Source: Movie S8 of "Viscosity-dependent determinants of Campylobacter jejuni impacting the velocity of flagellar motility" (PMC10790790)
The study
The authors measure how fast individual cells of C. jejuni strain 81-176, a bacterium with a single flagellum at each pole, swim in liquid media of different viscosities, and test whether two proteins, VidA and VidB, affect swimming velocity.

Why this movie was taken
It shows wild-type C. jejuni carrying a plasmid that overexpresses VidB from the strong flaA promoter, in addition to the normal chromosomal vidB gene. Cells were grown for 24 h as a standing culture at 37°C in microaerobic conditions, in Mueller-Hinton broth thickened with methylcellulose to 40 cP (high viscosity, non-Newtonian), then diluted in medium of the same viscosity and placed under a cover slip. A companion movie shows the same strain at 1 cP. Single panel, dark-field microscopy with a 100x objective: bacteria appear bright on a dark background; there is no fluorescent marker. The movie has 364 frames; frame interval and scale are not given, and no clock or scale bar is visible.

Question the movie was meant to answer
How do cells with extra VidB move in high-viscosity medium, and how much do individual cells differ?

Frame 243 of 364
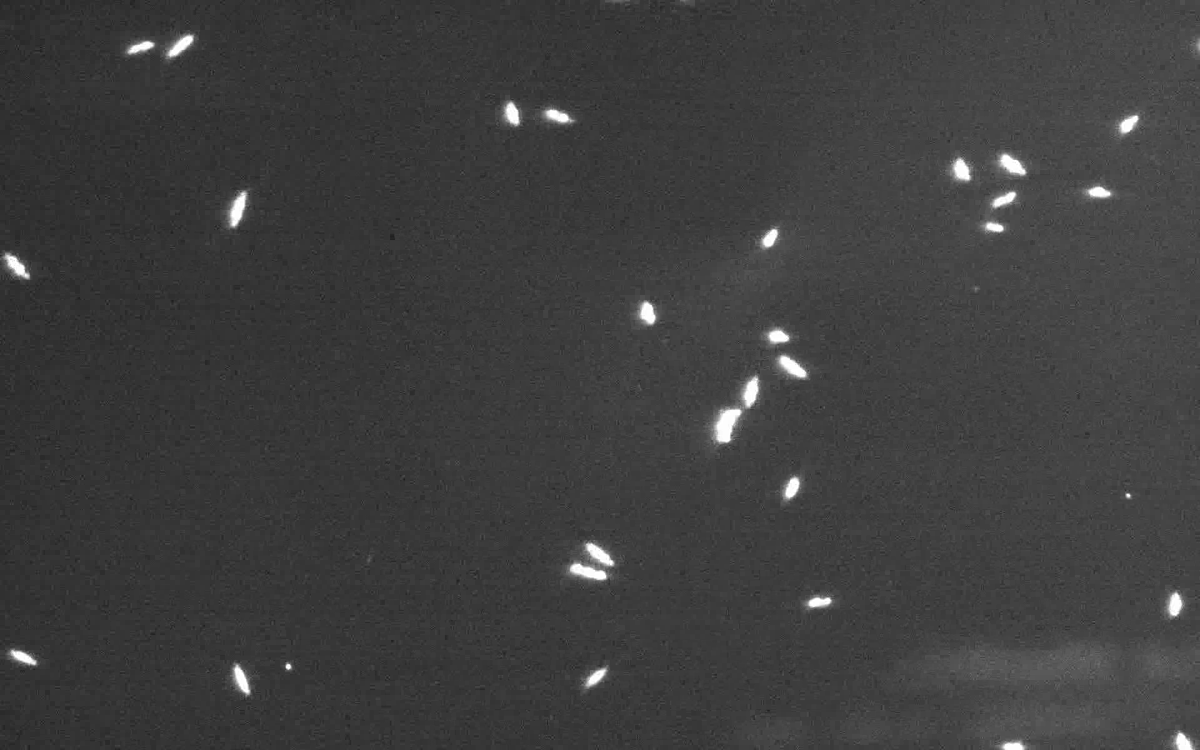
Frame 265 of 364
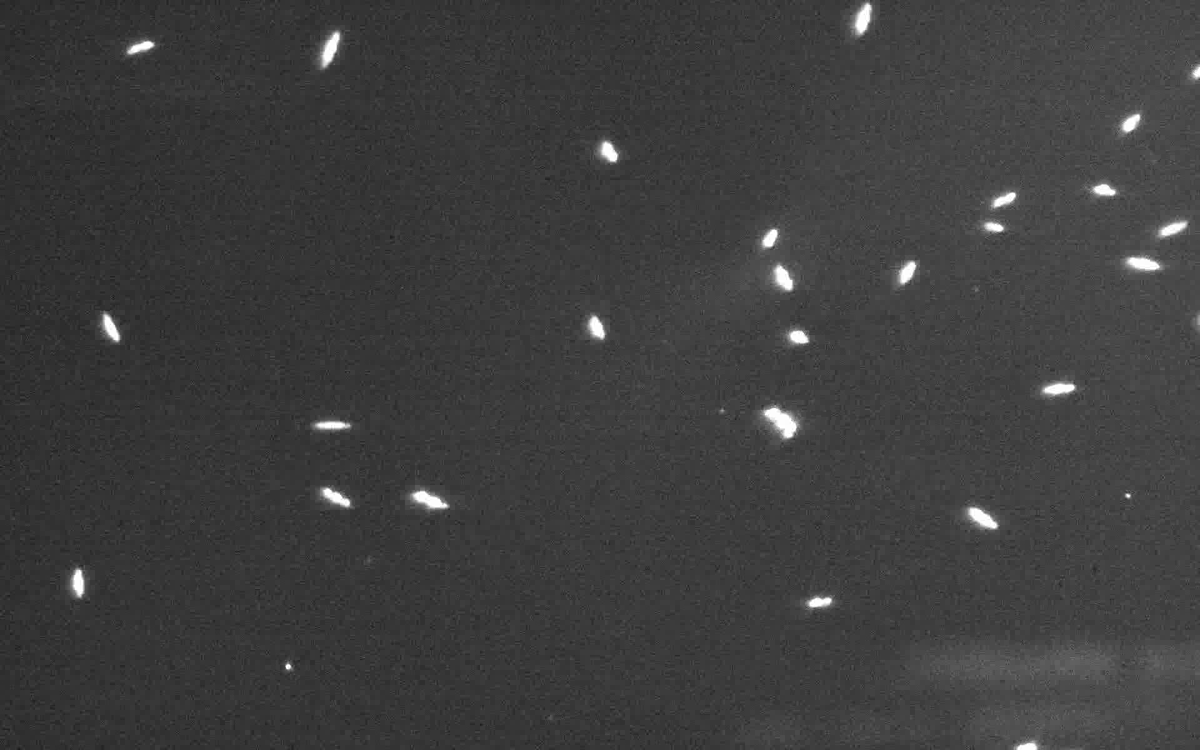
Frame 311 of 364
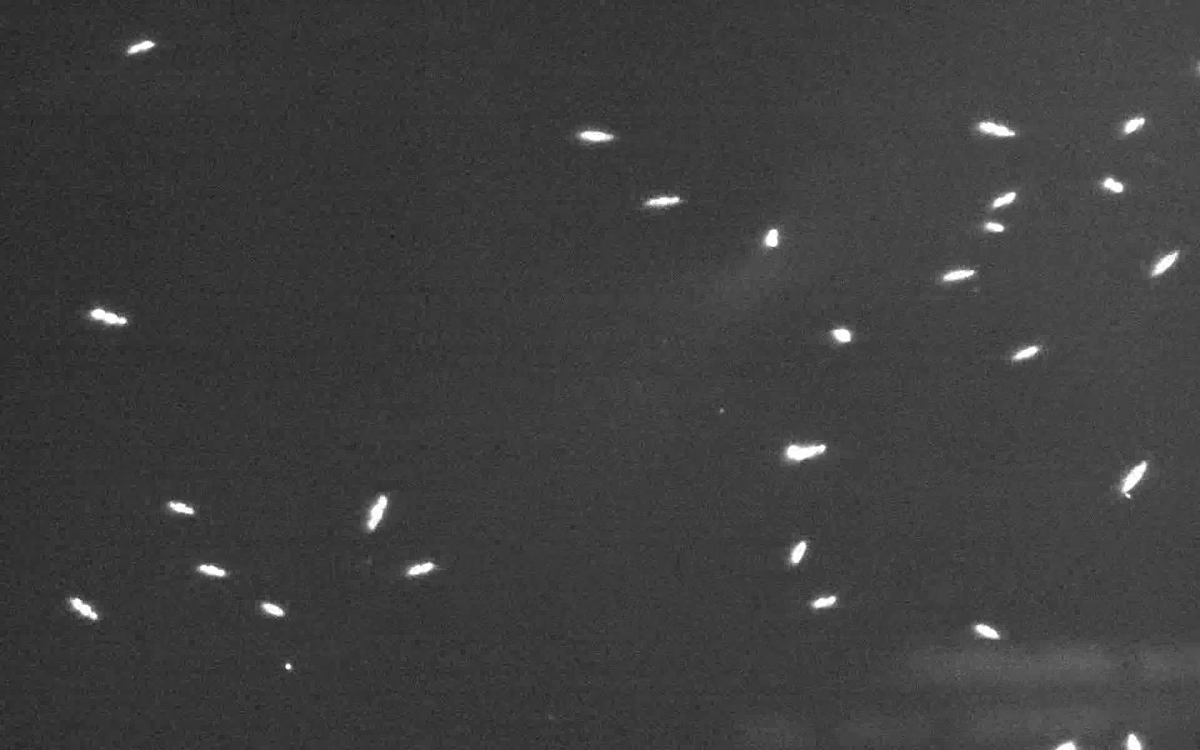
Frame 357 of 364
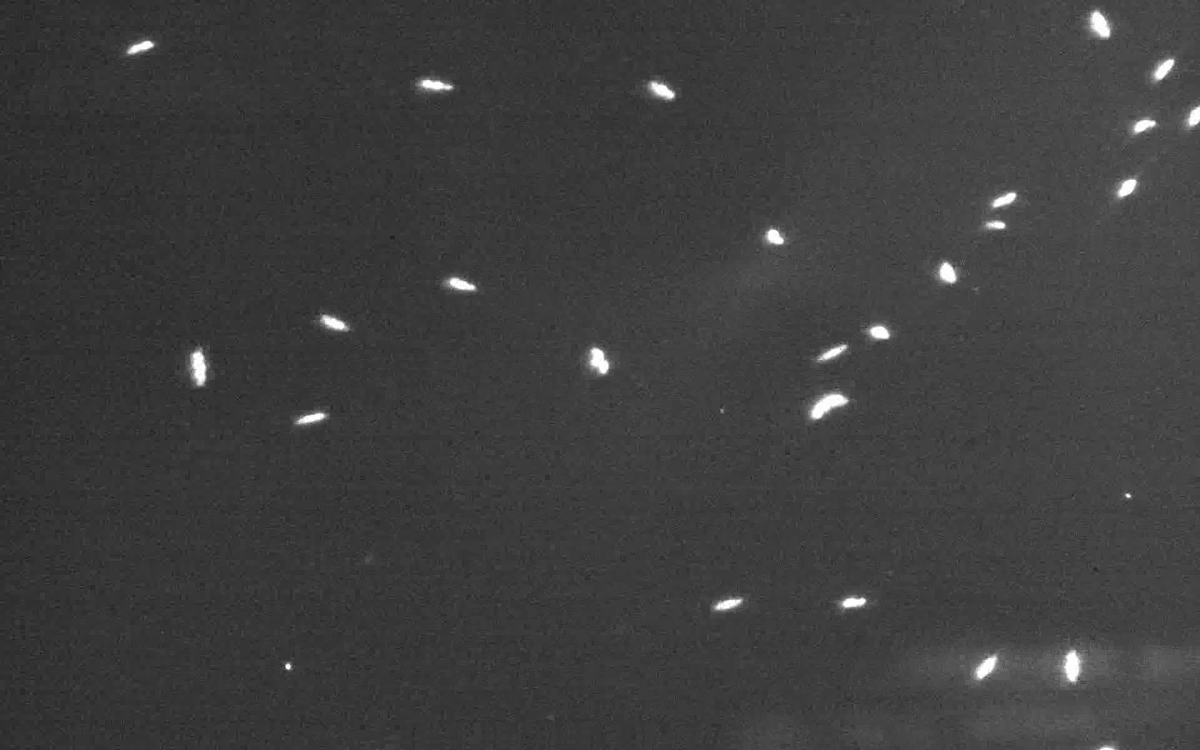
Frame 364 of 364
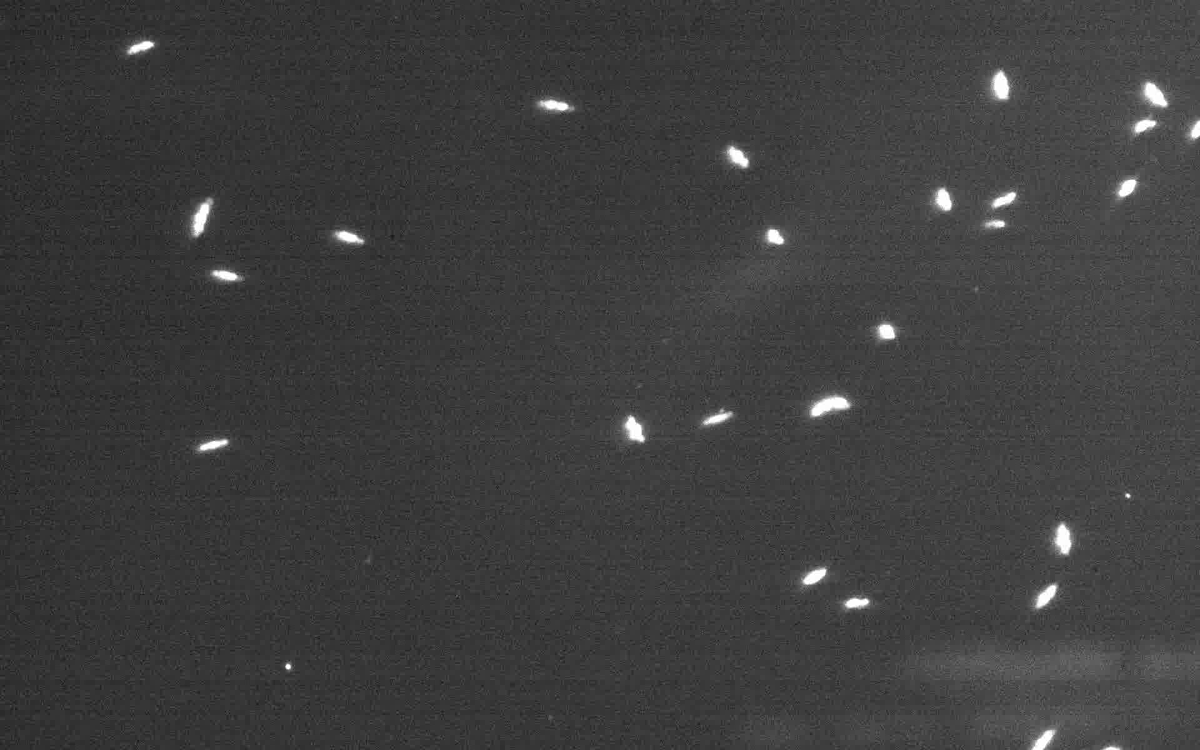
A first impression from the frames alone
One cell enters a bout of rapid back-and-forth switching while neighbours keep running. The notes record eight turns by this cell, six of them within about 27 frames with legs of only 4–8 frames, mostly without contact. Nearby rods run straight. Its axis changes in steps, so repeated switching both traps it locally and reorients it. Established knowledge: polar motor reversal and filament wrapping exchange occur in C. jejuni. Inference: the switching rate, and not only thrust, varies strongly between cells or in bouts. CheY-P level, faulty wrapping under high torque or unequal flagella are candidates. A per-path average speed would misread such a cell as weak.

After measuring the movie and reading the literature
One bacterium reverses repeatedly while neighbours swim straight
In one movie of gut bacteria making extra VidB in thick liquid, one cell reversed eight times within about 40 frames while its neighbours swam straight, a back-and-forth swimming already known in this species and also seen here in wild-type cells.

C. jejuni has a flagellum at each pole and turns by exchanging which one is wrapped round the body, so reversal itself is expected. The question was whether one rod in the VidB-overexpression movie really enters a burst of reversals that its neighbours lack.

What cannot be tested comes first: there is no cheY mutant, empty-vector control, labelled filament or long track here. Cause, mechanism, and 'bout' versus lasting high rate all stay open.

The turns are real. One rod is followed without a swap from frame 293 to about 354 and reverses eight times, six of them at frames 321-347. Bout legs last 4-9 frames after correction for omitted frames. Four neighbouring tracks run on. 'Mostly without contact' holds for 5 of 8 turns but only 3 of the 6 in the bout: the rod touches one neighbour at 317-319 and merges with another at 332. One direction looks slower and shorter than the other, but the ranges overlap in a single cell.

Are turns unevenly shared? In this movie, yes: 96 of 129 tracks never turn, 3 of 129 have runs of short legs, and dispersion stays above one shared rate without the two extreme tracks (1.79, p=0.002) and in isolation-filtered sets. For the focal cell alone the excess is p=6e-4 after correction, but with its five contact-free turns only it is not significant by my hand sum. In the other three 40 cP movies the strict counts fit one rate per movie, so the uneven sharing is clear in 1 of 4.

The behaviour is ordinary. WT cells without the plasmid reverse on the spot in open space, and audited WT and vidA turns are mostly real. Tracks with any turn are 18 of 128 here against 64 of 144 in WT. Whether VidB causes that is doubtful: in the first 60 frames the strict WT rate matches the VidB rate, then climbs as speed falls, and vidA vidB reverses less than WT.

The source paper measures velocity; I found no reversal count in the passages, supplement or Fig 7; the other figures were not opened. PMC7332011 already describes the back-and-forth swimming and its wrapping exchange in viscous medium. What is left as new is a per-track count in one VidB movie.

Conclusion: the observation is confirmed, with more contact than the reader noted. The claim that switching varies between tracks is supported in this movie only. A VidB effect on reversal rate has about an 18% chance and needs matched, replicated movies.

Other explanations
(1) Identity swap in the cluster: <3%; the bodies can be followed frame by frame. (2) Contact or near-contact contributes to the rapid bout: about 25%; 3 of the 6 bout turns lie within two frames of an overlap, but 342, 347 and the earlier 307, 309 do not. (3) One weaker or faulty flagellum making one direction short-lived: about 30% as a contributor; slower and shorter legs in one polarity, overlapping ranges, one cell. (4) High CheY-P or a local stimulus: untestable here, about 30% as a contributor. (5) Chance under one shared rate: about 10%; p=6e-4 with all eight turns but not significant with the five contact-free ones, and alternating unequal legs make a Poisson null optimistic. (6) Dropped frames: they add at most about a frame to a leg and create no reversal. Percentages overlap because 2-4 can act together.

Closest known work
PMC7332011 (opened, passages) is nearest: C. jejuni 81-176 has 'repetitive short runs and reversals', a 'characteristic back-and-forth pattern'; in methylcellulose a reversal swaps which filament is wrapped, and cheY mutants do not switch. Same: strain, viscous medium, behaviour. Left as new: only a count of reversals per track in a VidB-overexpression movie, uneven between tracks and low overall. PMC12445086 (opened, passages): same account of turning. PMC4640873 (opened for variability terms only, nothing relevant returned): its abstract reports forward and backward interval distributions in Vibrio alginolyticus. Abstracts only: PMC7834020, H. pylori faster in one rotation direction; PMC10140304 and PMC12713396, YcgR with c-di-GMP lowers motor speed and biases rotation to CCW.

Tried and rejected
The first tracker lost most cells in the dense mp4 movies; it was redone after finding that every third file frame is a duplicate and true steps alternate 2:1. Loose counts (1393 WT turns) are rejected; an eye check of 9 turns from the permissive filter showed several swaps. The strict filter excludes the focal cell, which swims in a cluster, so its test uses all full-rate tracks, contact turns included. Axis changes of 75-116 degrees at turns in a check are rejected as merged-blob artefacts, as is the 6.6 px/frame of the last leg, which is cut by the edge. The second rod (track 120) has 12 scored turns, but a neighbour touches it at about frame 150, it overlaps another from 164, and its late part is cut by the image edge; its count of 12 is not relied on.

